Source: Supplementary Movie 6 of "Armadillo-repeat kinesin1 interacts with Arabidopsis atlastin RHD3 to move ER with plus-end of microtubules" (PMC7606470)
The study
The authors use Arabidopsis thaliana to ask whether the microtubule kinesin ARK1 and the atlastin-like GTPase RHD3, which fuses endoplasmic reticulum (ER) membranes, are connected in shaping the ER. They use genetics, protein interaction tests and live imaging of tip-growing root hairs and of leaf cells.

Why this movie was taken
It is part of the description of where the two proteins are in a growing root hair. One root hair of a seedling is filmed in the cortex of its subapical region while it elongates; a companion movie shows the middle plane. The plants carry gARK1-GFP (genomic ARK1 under its own promoter) and RFP-RHD3, from a cross of ren9-1 (an ark1 mutant) with rhd3-1, each carrying its tagged protein; offspring with wild-type root hairs were imaged. No drug is mentioned for this movie. Colours are not labelled in the frames: green is most likely gARK1-GFP and magenta RFP-RHD3, with overlap white. Single merged panel, 60 frames; no clock or scale bar is visible, and the frame interval is not stated for this movie.

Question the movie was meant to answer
How are the ARK1 and RHD3 signals distributed relative to each other in the cortex over time as the root hair elongates?

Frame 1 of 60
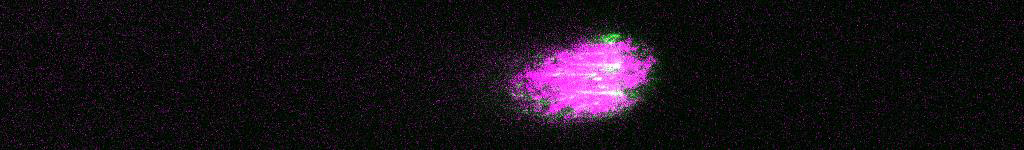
A root hair is a single epidermal cell that elongates at its tip. Behind that tip, cortical microtubules run mostly lengthwise beneath the plasma membrane, among the tubules and sheets of the cortical ER. RHD3 sits in the ER membrane and uses GTP to fuse tubules into a connected network. ARK1 is a kinesin known from other work to track growing microtubule plus ends and promote their switch to shrinkage. The experiment asks whether ARK1 meets RHD3-bearing ER as microtubules grow, which could let microtubule ends guide where ER extends or fuses.

At this moment RFP-RHD3 fills nearly the whole visible patch of cortex, consistent with dense ER, though the signal is too strong to resolve individual tubules. The patch's rear and sides end where the curved cell surface leaves the focal plane. ARK1-GFP is concentrated in several short streaks along the hair's axis, the strongest brightest at the end facing the apex, as expected if ARK1 is enriched at microtubule ends; one frame cannot show their movement. These bright ends lie roughly level across the hair, behind a rounded apical zone of faint, diffuse ARK1, and RHD3 reaches past them toward the apex. Most streaks overlap RHD3, but with RHD3 nearly everywhere this shows proximity, not binding. One ARK1 patch at the flank has little RHD3, so the two distributions are not identical.

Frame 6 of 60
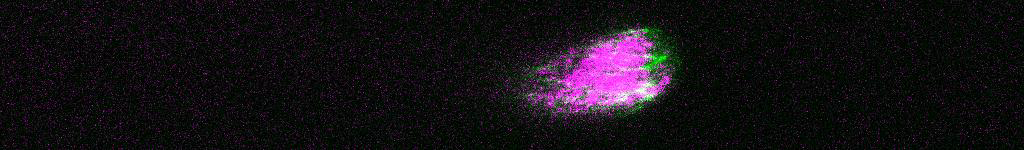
ARK1 is now seen moving, as expected if it rides growing microtubule ends. The flank patch noted earlier becomes a short streak whose front and rear both advance toward the front of the visible cortex through frame 5, then it fades by frame 6. Its front moves more than twice as fast as the cell edge, so bulk forward displacement alone does not explain its motion. Growth of a lengthwise microtubule, with ARK1 leaving the older lattice behind, is the likeliest cause, although the microtubule itself is unlabelled. A central streak also extends forward from frame 3, so the level row of ends at frame 1 has broken up.

The RHD3 patch also shifts modestly forward while its rear thins. This fits ER-rich cortex keeping pace with tip growth, but a change in the focal plane could contribute.

At frame 6 the leading ARK1 streaks lie where RHD3 is sparse, while others still overlap it. Moderate RHD3 was present there at frames 3–5 and has just thinned, so these ends entered cortex that held some ER and remained after it withdrew. ARK1 at an end therefore does not by itself hold dense RHD3 beside it.

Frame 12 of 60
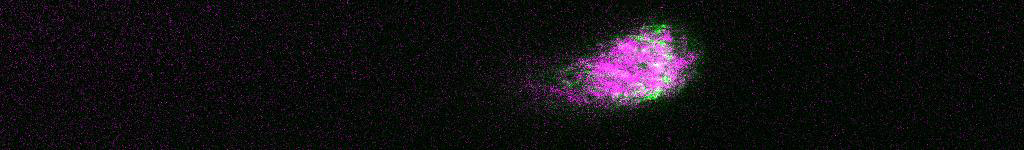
ARK1-marked ends line up across the subapical cortex again while the hair keeps elongating. The streaks that led at frame 6 give way to short foci, and by frames 10–12 these form a row across the hair, set back from the apex behind faint, diffuse ARK1. The row advances with the cell although its foci change position and brightness, probably because new microtubule ends replace those that stop growing at about the same distance from the tip.

The ER-rich cortex advances too. RFP-RHD3 reaches farther forward by frame 12, while its rear, briefly denser at frame 7, thins again. This sustained trend makes advance with tip growth more likely than a single focus change, though slow focal drift remains possible.

RHD3 returns by frame 7 to the front cortex where it had thinned around ARK1 streaks at frame 6, and by frame 12 it extends beyond the ARK1 row toward the apex. Because RHD3 was there before frame 6 as well, this is refilling of a brief gap and does not show that microtubule ends pulled or guided ER. Small RHD3 gaps near the front, some containing ARK1, come and go between frames, which suggests ER remodelling, but individual fusions cannot be resolved.

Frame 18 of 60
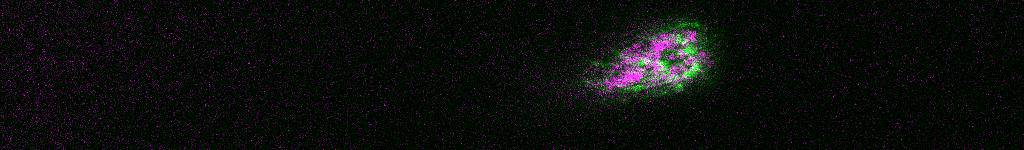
The cortical ER changes from a nearly continuous RHD3 signal to a patchier one, while ARK1 stands out more at the front and flanks. RHD3 stays dense through frame 14, then breaks up progressively from frame 15, its total signal falling by about half by frame 18 while ARK1 falls far less. By frame 18 a clear gap has opened near the front, with ARK1 spots along its border and others in smaller gaps. The gap could be an open mesh of the ER network or an organelle pushing the ER aside; one frame cannot separate these. The level row of ARK1 foci also loosens after frame 15 into streaks and scattered spots.

The ER may be loosening into a more open network, but the visible patch also shrinks: its rear moves forward much farther than its front. A focal plane now grazing only the outermost cortex would do this too, excluding deeper ER while keeping cortical, microtubule-associated ARK1. Focal drift therefore deserves more weight than I gave it earlier, alongside tip growth.

Most ARK1 still lies over some RHD3 signal, but the bright ARK1 spots do not coincide with the dense RHD3 patches more than displaced positions would. The two proteins share the cortex without sharing a fine pattern.

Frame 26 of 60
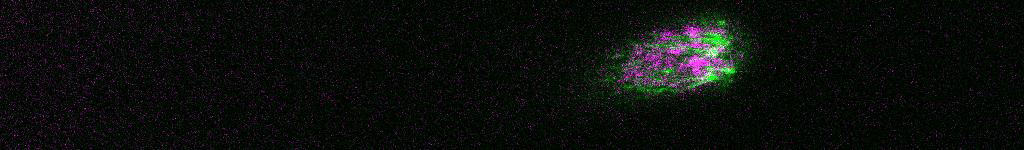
ARK1 gathers again in a zone just behind the front of the visible cortex, and that zone advances with the cell. The foci that had scattered by frame 18 form a level row by frame 21, much as at frames 10–15, and lie farther forward by frames 25–26. Several end lengthwise streaks, including one along a flank, as expected if many microtubules point their growing ends toward the tip. The row's return at a similar distance from the apex suggests a place where microtubule ends repeatedly collect.

The ER rearranges faster than this advance: dense RHD3 fills the frame 18 gap by frame 19, so the gap was transient, not a lasting opening in the network. RHD3 then becomes more striated along the hair, suggesting ER strands lying between or along microtubule tracks. The ARK1-rich band of frame 22 overlaps RHD3 strongly in frame 23, yet by frame 26 some foci again stand beside it, so contact appears brief and local.

Front and rear of the patch now advance by similar amounts, which favours tip growth over the focal drift I stressed at frame 18.

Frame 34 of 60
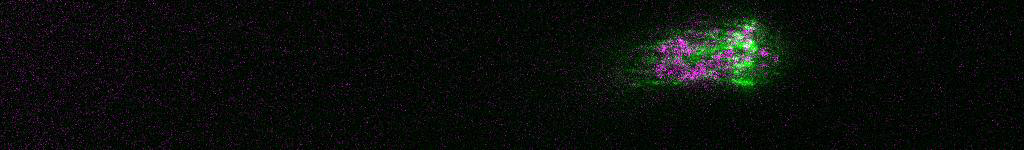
ARK1 still forms a band across the subapical cortex, and the ER reaches farther past it toward the tip. RFP-RHD3 already lay a little ahead of the brightest ARK1 foci at frame 26; from frames 28–29 that margin widens and persists in weaker, changing patches through frame 34. The ARK1 band is therefore not the leading edge of the cortical ER, though a plane slightly deeper near the dome could also widen the margin.

The band keeps a nearly constant distance from the apex while the foci within it change shape, so it is probably maintained by turnover. It may mark where many microtubule ends pause or begin to shrink. In the study's companion movie of the middle plane, ARK1 is brightest at the cell edge on both sides just behind the dome, which suggests that this band is part of a ring around the hair.

Behind it, the dense RHD3 masses of frames 26–28 disperse into smaller patches. By frame 34 a lengthwise ARK1 streak runs into the band with RHD3 on both sides, while foci in the band partly overlap RHD3. Contact thus remains local and variable.

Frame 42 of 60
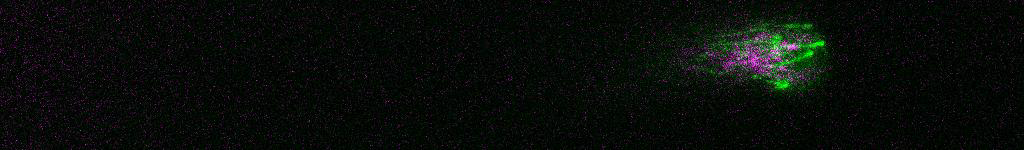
Microtubules now seem to grow out past the ARK1 band, which opens into separate lengthwise streaks. ARK1 still forms a band at frame 35. By frames 37–38 a streak on one flank extends ahead of it and angles toward the tip, and by frames 41–42 several long streaks reach the front of the visible cortex, two of them brightest near their forward ends. The leading end advances more than three times as fast as the cell edge between frames 40 and 42, as expected for plus-end growth. The band I described at frame 34 is therefore not a fixed stopping zone. By contrast, one focus on the opposite flank persists and advances roughly with the cell, so it may be a cluster of ends that is continually renewed.

RHD3 becomes dense behind the band at frames 37–38, then weakens and retreats from the rear by frame 42. The fainter ARK1 streaks behind the band fade from the rear over the same frames, so the shank is probably leaving the focal plane; ER redistribution need not be invoked. The leading ARK1 ends now largely lack RHD3, because they have entered an apical dome where RHD3 is sparse, while overlap persists farther back. ARK1 at growing ends therefore does not require dense RHD3-labelled ER beside it.

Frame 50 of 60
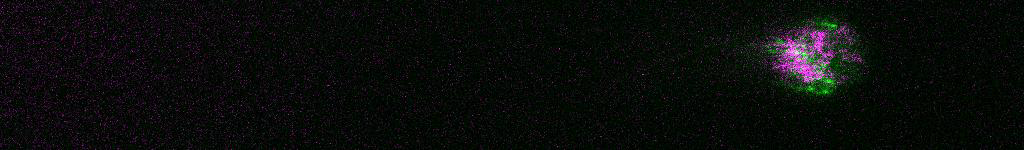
The long microtubule-end streaks give way to short ARK1 foci, while RHD3-rich ER gathers behind the apex and extends toward it. The leading streak still gains a little ground through frame 44 as it dims, and is gone by frame 45. Its neighbour loses ground from frame 43 and is reduced to a focus by frame 45, fitting a switch to shrinkage, though ends leaving the plane are possible.

With the streaks gone, the rounded dome ahead of the foci again holds mainly diffuse ARK1, probably an unbound cytoplasmic pool, and little RHD3. A similar faint apical ARK1 zone has been present since frame 1, so it is not a new accumulation. RHD3 patches reach into it at frame 46. At frame 47 an ARK1 streak again points forward from near the shortened end's position, with RHD3 lying along it; this is among the closest local matches in the movie, but it is gone by frame 48. By frame 50 RHD3 is dense, with branched patches farther forward, while ARK1 foci lie on both flanks and in the centre.

The rear of the patch advances more than its front, so the section keeps losing the shank as the hair grows or tilts. Central ARK1 foci persist, so the section probably still grazes cortex there.

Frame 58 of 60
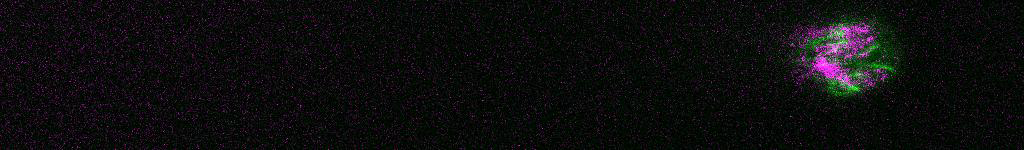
A microtubule end now appears to grow through the ER-rich zone and out toward the apex. An ARK1 streak that is short and central at frame 51 advances along the hair in every frame, then becomes longer and reaches near the front of the dome by frames 57–58. It gains ground on the advancing cell edge, most rapidly at frames 55–57, as expected for plus-end growth, and its unbroken straight path makes it probably a single end. At frames 57–58 a second streak extends into the dome on the other side. RHD3 lies around the first streak at frame 51, overlaps its forward part at frame 55 and is sparse there by frames 56–57, so contact is again transient and ER does not visibly follow this end.

Behind it, RHD3 is patchier around frames 53–56, then gathers by frame 58 into a dense mass with an oblique strand reaching toward ARK1 on one flank. This suggests rapid ER redistribution, perhaps driven by actomyosin streaming, which is unlabelled here.

Front and rear of the visible region again advance similarly, so the gathering of RHD3 is not explained by a shrinking section, though a small change in depth could still add to it.

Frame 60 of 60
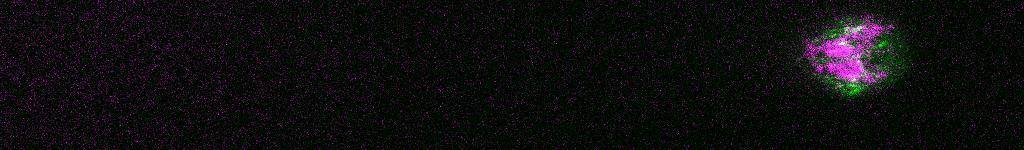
The microtubule end that had grown toward the apex now loses its ARK1: the leading streak stops gaining ground and looks more diffuse at frame 59, and is barely distinguishable by frame 60. This fits a switch out of growth, which ARK1 itself is known to promote, though the end may have left the plane. No dense RHD3 fills its path before it fades, and RHD3 spreads over the base of that path only at frame 60, so this event gives no sign of ER being drawn along behind the growing end. The second ARK1 streak, nearer the opposite flank, persists and moves slightly forward with the cell, as does the focus at the other edge.

The ER reorganises faster: the oblique RHD3 mass breaks into patches at frame 59, then forms two lobes by frame 60, with extensions along both flanks. The apical centre still holds mostly diffuse ARK1.

Across the movie, the two proteins share the advancing subapical cortex, and much of the bright ARK1 lies over RHD3 signal, especially early. Their fine patterns match only in occasional frames, and RHD3 patches change faster than ARK1 streaks. That permits transient ARK1–RHD3 contact, but cannot demonstrate binding or ER fusion.

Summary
A root hair grows steadily at its tip while its subapical cortex keeps rebuilding microtubules and ER. From other work, ARK1 tracks growing microtubule plus ends and promotes their shrinkage, while RHD3 fuses ER tubules. The movie has no clock, so times are frame numbers.

The apical edge and the ER-rich cortex advanced throughout. RHD3 was nearly continuous at frame 1, patchier by frame 18, scattered by frame 34, and dense again in two lobes by frame 60. ARK1 foci formed a band across the subapical cortex, at a similar distance behind the apex from start to finish. The band loosened and re-formed (level at frames 1–2, 10–15 and 21–36), and ends repeatedly grew out ahead of it: frames 3–6, 37–44, and 51–58, the last fading by frame 60. These ends advanced faster than the cell edge, probably as microtubule growth, although microtubules are unlabelled. At frames 39–43 both signals faded from the rear together, so the shank probably left the focal plane; the RHD3 loss near frame 18 may also include focal drift.

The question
The movie answers this partly. ARK1 and RHD3 share the advancing cortex but are distributed differently: ARK1 in streaks and foci, RHD3 in broad, quickly changing ER patches. Nearly all bright ARK1 lay over RHD3 signal early, when RHD3 was almost everywhere, and roughly a third to three-quarters did after frame 40. At fine scale the two patterns were on average no more alike than displaced positions, with brief exceptions (for example frames 13, 23 and 47). The same comparison readily detects the match between ARK1 and the filaments in the study's Movie 1. RHD3 usually reached nearer the apex than most ARK1 foci, but ARK1 streaks overtook it at frames 41–44 and 56–59, so no consistent leader emerges. Refilling of a brief RHD3 gap around ARK1 (frames 6–7) does not show guidance. The movie cannot show binding or ER fusion, cannot exclude co-movement of individual tubules it does not resolve, and the channel assignment is inferred.

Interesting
First, the ARK1 band keeps its place behind the moving apex although its foci turn over (frames 1–60). Many plus ends may pause or switch to shrinkage there, perhaps coordinated with growth. The companion middle-plane movie shows bright ARK1 at both cell edges just behind the dome, suggesting a ring. I am fairly sure of the band, less of its cause. Imaging ARK1 with a microtubule marker, and microtubule dynamics in ark1, would test this.

Second, the apical dome holds diffuse ARK1, and RHD3 is sparse there for most of the movie. The companion middle-plane movie shows the same arrangement throughout, so a changing optical section is not needed to explain it. It could be a cytoplasmic ARK1 pool supplying new ends, in a zone from which most ER is excluded. My confidence is moderate for the zone, low for its role. A free cytosolic marker and photobleaching recovery would test it.

Third, much of the RHD3 pattern changes between successive frames, while ARK1 streaks and foci can be followed for several (frames 18–19, 51–60). Actomyosin streaming may move the ER, with microtubules giving only brief contacts. I am fairly sure of the rapid change, unsure of its driver. Mild actin or microtubule depolymerisation, with a luminal ER marker, would test it.

